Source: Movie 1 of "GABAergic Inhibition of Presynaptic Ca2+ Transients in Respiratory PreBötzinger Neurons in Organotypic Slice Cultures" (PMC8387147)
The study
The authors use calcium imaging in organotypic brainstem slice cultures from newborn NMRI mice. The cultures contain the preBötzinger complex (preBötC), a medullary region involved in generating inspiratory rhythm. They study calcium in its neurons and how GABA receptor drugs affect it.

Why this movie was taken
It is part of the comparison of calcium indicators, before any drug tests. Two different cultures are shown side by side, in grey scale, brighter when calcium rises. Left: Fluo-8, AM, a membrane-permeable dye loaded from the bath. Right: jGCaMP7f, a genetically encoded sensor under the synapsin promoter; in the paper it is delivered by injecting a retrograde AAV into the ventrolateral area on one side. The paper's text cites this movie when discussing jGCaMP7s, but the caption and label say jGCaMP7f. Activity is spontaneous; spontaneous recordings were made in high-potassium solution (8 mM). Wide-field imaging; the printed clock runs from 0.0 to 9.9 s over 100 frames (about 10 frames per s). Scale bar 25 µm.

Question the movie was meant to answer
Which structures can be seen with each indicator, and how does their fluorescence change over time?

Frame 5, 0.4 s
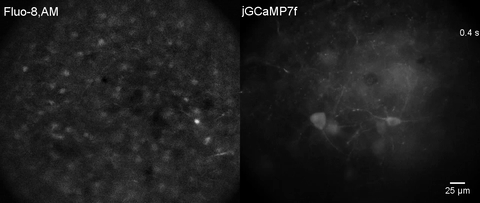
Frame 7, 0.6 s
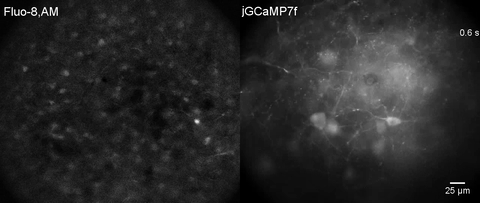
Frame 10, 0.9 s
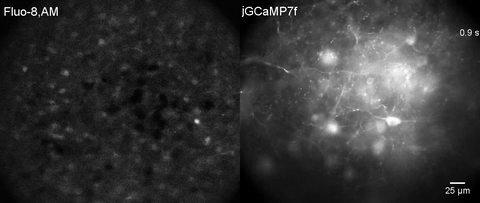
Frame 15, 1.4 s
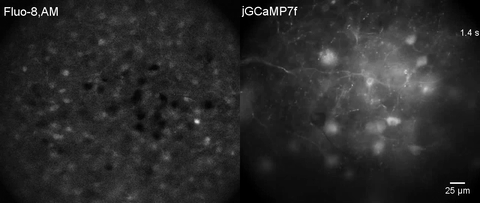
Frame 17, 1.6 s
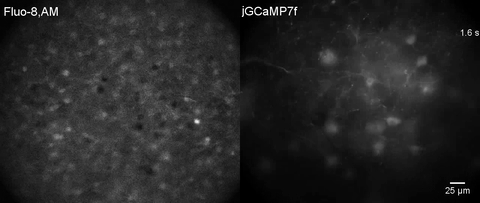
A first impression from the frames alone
Late-recruited neurons may first dip below their surroundings at burst onset. Seen: the ring-shaped cell is a dark, soma-sized disc as the haze rises in all three bursts (0.4, 4.5 and 8.2 s), brightens late and outlasts the haze. At 0.2 s two faint dark patches seem to lie where late, long-lasting somata appear by 1.4 s, so the pattern may belong to a group. Inference: these cells may be inhibited at onset and then released or rebound, as expected of cells active late in or after the inspiratory phase. Quiet somata excluding bright neuropil, or background subtraction, could also make dark shapes. The two patches are weak evidence, seen clearly in one burst only.

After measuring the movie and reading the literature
Late-firing breathing neurons look dark at burst onset
In one cultured slice of the breathing centre, the same 5 of 14 measured slow-fading cell sites look like dark holes at the start of all three bursts and then brighten roughly 0.04–0.1 s after their surroundings, which late firing in a background-subtracted movie can explain without inhibition, although inhibition could not be tested.

The test that matters most, whether these neurons fall below rest as a burst begins, cannot be run on this movie. Between bursts most of the jGCaMP7f field reads zero, so the display appears subtracted and clipped, and there are no voltage or drug data for it.

What is seen is firm but narrow: one culture, three bursts. Of 14 slow-decaying sites, five are clearly darker than the glowing neuropil at the first visible frame, in 15 of 15 cell-bursts, against 2 of 27 at the other nine sites (the five were picked by mean darkness). Only 0.5% of random sites are as dark, and a blind dark-spot search hits slow-decaying sites in 4, 5 and 5 of 8 spots. The ring-shaped cell is one of the five, and the reader's two doubtful patches are probably two more. Nine slow-decaying sites are not dark, so slow decay alone does not make a hole.

Timing explains most of it. The five rise 0.4-1.0 frames, about 40-100 ms, after their surroundings. Across 14 sites, the delay fitted without the first visible frame predicts darkness in that frame (Spearman -0.92). Model comparison prefers delay in 9 and a sub-floor offset in 6 of 15 dark cell-bursts, and passive shading in none. Delays at dark and other sites overlap, so this is a gradient more than a class.

Two results go against a pure delay. It predicts slightly too much light in the held-out frame in 15 of 15 dark cell-bursts, by a median of 0.9 display units. Other sites err the same way in about 17 of 27, some by more, so clipping is the likelier cause, but a very small dip would look the same. And the offset model's 6 wins could hide a dip.

The paper's traces fall almost continuously until the next onset, and in the Fluo-8 culture ten selected responding somata sink below their surroundings well before onset. That supports slow recovery plus subtraction, though a pixelwise version of the Fluo-8 test found no correlation.

I commit to late recruitment seen against earlier neuropil (about 78%). Inhibition then release remains possible (about 14%): phasic inspiratory inhibition exists in rhythmic slices, but cells inhibited there stop before the burst. The cause of the lag is untested.

All nine figures were viewed and none shows this. Staggered recruitment of preBötC neurons is already described (PMC6129845). What is left as new is small: a recurring late group of five sites in one culture. Raw frames would settle the dip; GABA-A and glycine blockers its cause.

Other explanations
1) True onset inhibition, then release or rebound: about 14%. For: cell-specific, recurring, near-zero values at onset; first-frame shortfall in 15 of 15; phasic inspiratory inhibition exists in rhythmic slices (PMC13228582). Against: no visible fall; delay predicts most of the darkness; shortfall of similar size occurs at non-dark sites; the inhibited cells in that paper stop firing before the burst, whereas these fire in it. Untestable here. 
2) Quiet somata excluding bright neuropil with no timing difference: about 4% alone. Preferred in 0 of 15 dark cell-bursts, and most of these cells outshine their surround later. May contribute. 
3) Division by a bright resting soma (if the movie is dF/F; the paper does not say how the movie was made): about 3% alone. Lowers gain, does not delay the rise. 
4) Compression, noise or splicing: about 1%. Same five sites in 3 of 3 bursts; block compression only blurs edges.

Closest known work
PMC6129845 (opened by passages), nearest: calcium imaging in mouse preBötC slices; irregular-type cells tend to activate early, regular-type excitatory and glycinergic cells later. Same: staggered recruitment within a burst. Differs: acute slice, OGB-1, peak timing; no dark somata or onset dip in the passages read. Left as new: only a recurring late group of five sites in one jGCaMP7f organotypic culture, seen as dark discs. 
PMC13228582 (preprint, opened by passages): whole-cell data with phasic inspiratory inhibition and expiratory cells hyperpolarised before inspiration; those cells stop before the burst. 
PMC4974055 (opened by passages): organotypic brainstem culture, calcium network analysis; no onset dip found. 
PMC6338468 (abstract only): neuropil activity precedes individual somata in striatal cholinergic cells. 
PMC5823956 (abstract only): neuropil contamination of soma signals.

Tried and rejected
Real fall at onset: none visible, floor clipped. Pre-onset darkness in jGCaMP interburst frames: not readable, most of the field is at zero. Scaled haze alone: preferred in 0 of 15 dark cell-bursts. Pixelwise Fluo-8 correlation of interburst darkness with burst amplitude was about zero (-0.04, 0.03, -0.04), against a general rule; the Fluo-8 support rests on ten somata picked for large responses. Slow decay alone does not make a cell dark: 9 of 14 slow-decaying sites are not, and one, (332,129), is brighter than its ring at onset in 3 of 3 bursts. Slow-decay strength against darkness is moderate (Spearman -0.60, p=0.022). Some early controls needed a delay in one burst, e.g. (393,120) 0.5 frames in burst 3. Movie 2 has no burst to test.

